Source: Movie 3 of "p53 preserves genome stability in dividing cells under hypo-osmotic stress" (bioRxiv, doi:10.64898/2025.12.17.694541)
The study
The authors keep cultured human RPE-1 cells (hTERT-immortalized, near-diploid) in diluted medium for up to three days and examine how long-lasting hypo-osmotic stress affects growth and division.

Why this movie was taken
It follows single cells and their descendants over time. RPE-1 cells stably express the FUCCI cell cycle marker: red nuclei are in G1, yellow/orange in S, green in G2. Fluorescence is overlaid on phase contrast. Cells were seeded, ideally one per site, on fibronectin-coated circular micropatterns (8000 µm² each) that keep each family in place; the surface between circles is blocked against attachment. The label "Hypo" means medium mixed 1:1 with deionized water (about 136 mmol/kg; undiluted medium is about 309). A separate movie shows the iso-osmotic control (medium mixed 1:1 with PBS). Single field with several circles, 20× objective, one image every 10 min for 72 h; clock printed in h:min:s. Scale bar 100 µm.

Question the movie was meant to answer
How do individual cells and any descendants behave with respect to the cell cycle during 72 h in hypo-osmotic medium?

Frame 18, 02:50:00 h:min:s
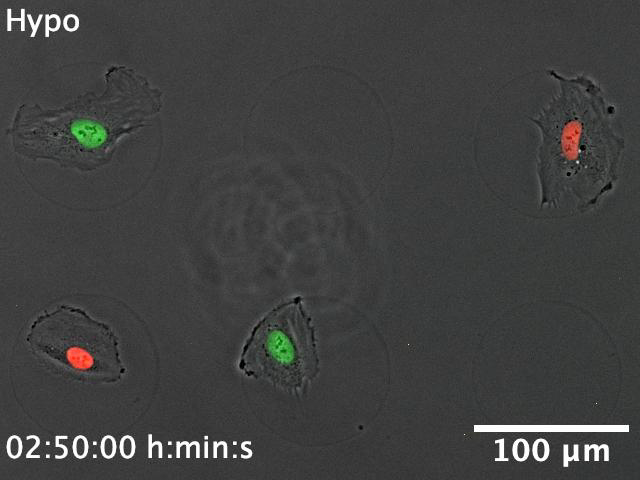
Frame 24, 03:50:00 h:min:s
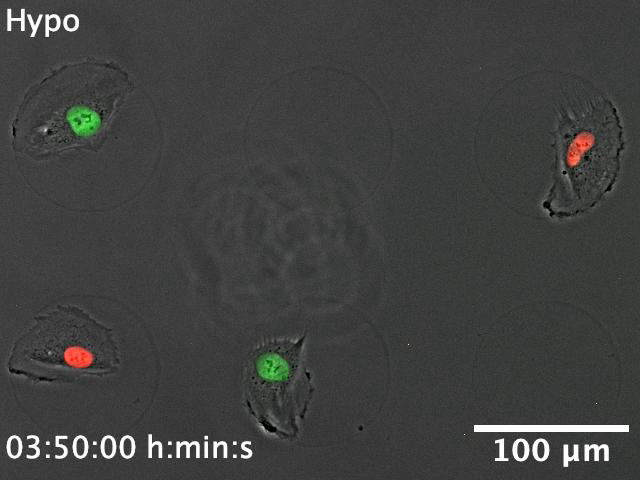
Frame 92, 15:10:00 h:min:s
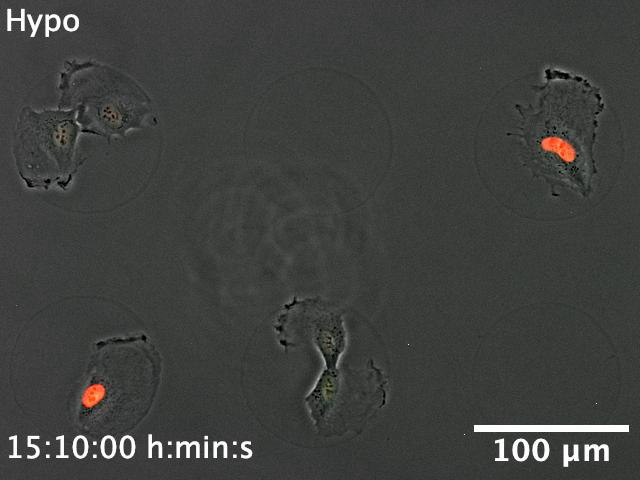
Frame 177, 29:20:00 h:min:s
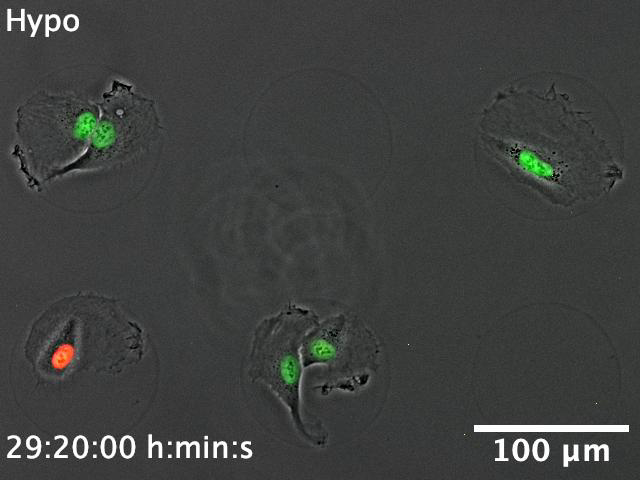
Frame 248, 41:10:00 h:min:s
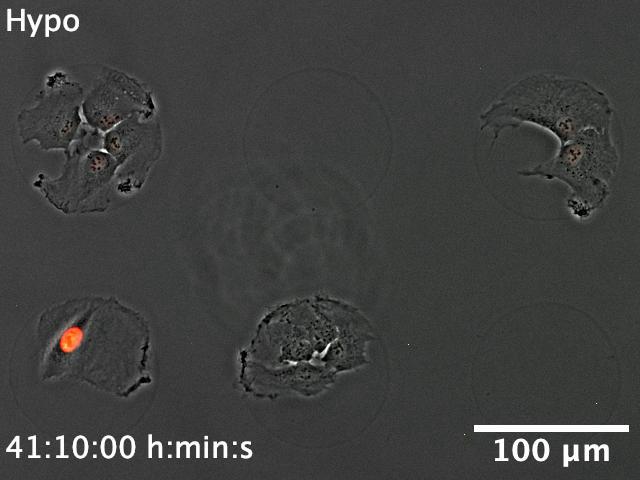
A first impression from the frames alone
Large geminin-reporter pulse that reverses without Cdt1 loss or mitosis. Seen: its geminin signal rises from about 19 h, peaks near 22:50 at a level like neighbouring G2 cells, and is back to baseline by 27 h. Cdt1 reporter stays bright, and the nucleus stays single for the remaining 45 h. Known: geminin reporter builds up when APC/C-Cdh1 is off, and leaving that state without mitosis is unusual. Inference: APC/C-Cdh1 may have been switched off and then back on before replication took hold, or stress may have triggered a p53-p21 exit after limited S phase. Because Cdt1 reporter normally falls in S phase, its persistence favours little or no replication. The bright signal partly saturates the display, so a small dip could be hidden.

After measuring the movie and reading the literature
Cell starts S phase, then backs out undivided
In diluted medium, one of four founder human cells switched on a marker of DNA copying for about as long as a normal copying phase, then lost that marker and stayed a single undivided cell for the remaining 45 hours.

What cannot be tested comes first: there is no DNA content, EdU, p21 or CDK2 readout, and red is clipped. That the cell copied DNA is an inference.

The observation holds for one of four Hypo founders. Its geminin reporter climbs from about 18 h, peaks near 22 h and is back at the 14-18 h level by about 27 h. Summed signal follows. There is one nucleus in 433 of 433 frames, and the same count catches the split of the upper-right founder. The peak is about 80% of G2 daughters but only 58% of that founder's G2, so 'like G2 cells' is loose.

The interpretation needs a correction. The first reader took red to be Cdt1, normally destroyed in S phase, and inferred little or no replication. The Methods give mKo2-SLBP. SLBP is lost at the end of S phase (established knowledge), and here red persists through the geminin rise and vanishes as cells turn green, in four daughter tracks and the upper-right founder. Red plus green is simply S phase. By one onset rule, the episode lasts 7.2 h, against 6.3 h for the upper-right founder to lose half its red. Daughters take 1.8-4.0 h. Substantial replication is allowed. What is unusual is the exit: geminin goes and SLBP stays.

The simplest account is an abortive cycle in which APC/C-Cdh1 came back on before S/G2. Against it, the population shows almost no 4N peak at 72 h, and a modest SLBP dip could hide under clipping. The fall takes 3.2 h, close to the 4.0 h rise, so speed is no strong proof of destruction; it does resemble the slow geminin loss of RPE-1 G2 cells pushed back to G1, rather than mitosis.

The behaviour is known in kind. After loss of CDK4/6 signalling, up to 15% of committed cells reactivate APC/C without dividing. A transient APC/C dip at cycle entry is the main rival.

The source paper does not report it in the passages and figures read. It scores phases only at 0 and 72 h, so this cell would be an undivided 'G1' founder, about 12% in Hypo and 5% in Iso. In the Iso movie, five flagged reversals were all tracker jumps, leaving none among 64 yellow-period tracks; tracks are fragmented, so this is weak absence. One cell cannot show that low osmolality is the cause. The useful test: rescan the authors' undivided founders for yellow-to-red returns, then stain for DNA and p21.

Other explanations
1. Transient APC/C inactivation without S phase (PMC12488482). For: pulse then restoration, red kept. Against: there it is partial, at 1-6 h after mitogen addition; here it starts near 18 h and lasts as long as a founder's S phase. About 20%.
2. Reporter behaviour peculiar to this cell (expression change, construct defect). For: one cell only. Against: the red reporter is steady in the same nucleus. About 10%.
3. Full S and G2 then G2 exit, with SLBP lost and recovered unseen. Against: red should go visibly low, as in the upper-right founder. About 8%.
4. Bleed-through, focus or illumination. For: dip and rebound at 152-155; slow green creep; one neighbour track falls slightly. Against: large rise and fall over hours with red, sharpness, background and single-nucleus shape steady. About 5%.
5. Hidden mitosis or slippage. Against: one nucleus in 433/433 frames, no mitotic halo, red never lost. About 2%.
Stopping early in S phase, with little DNA made, is a variant of the main explanation and is not excluded.

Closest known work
Nearest: PMC10338338 (opened). After loss of mitogen or CDK4/6 signalling, up to 15% of post-restriction-point cells lose CDK2 activity and reactivate APC/C without mitosis, ending G0-like with 4N DNA. Same: APC/C off, then on, undivided. Differs: trigger; no SLBP. Left as new: a possible case under hypo-osmotic medium with the S/G2 marker still present, 1 cell.
PMC12316910 (opened): RPE-1 FUCCI G2 cells collapse to G1 after DNA damage or Nutlin-3A; geminin takes over 4 h to go, against 30 min in mitosis. The 3.2 h fall here resembles the slow mode. Differs: trigger, G2, Cdt1 red probe.
PMC12488482 (opened): transient APC/C inactivation at G0/G1; rival 1.
PMC8242012 (opened): FUCCI2 under hyperosmotic pressure, stalls in G1 or S/G2/M; no reversal in passages read.
PMC5983510 and PMC7619399: abstracts only.

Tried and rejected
Red as Cdt1: rejected from Methods and red/green timing.
Fall 'much faster than the rise', and so strong evidence of active destruction: withdrawn, 3.2 h against 4.0 h.
Comparing a full width at half maximum with others' onset-to-red-loss: replaced by one onset rule.
Five Iso reversals: all tracker jumps.
Nuclear area as DNA content: uninformative, red blooming and growth.
Hidden mitosis: one nucleus throughout. Phase halo alone is a weak test, since non-mitotic values reach 163 in the upper-right founder; an earlier version was spoiled by the printed clock, and the a check script crashed before this step and was rerun as a check.
SLBP literature search: nothing relevant; S/G2 timing rests on these movies and established knowledge.

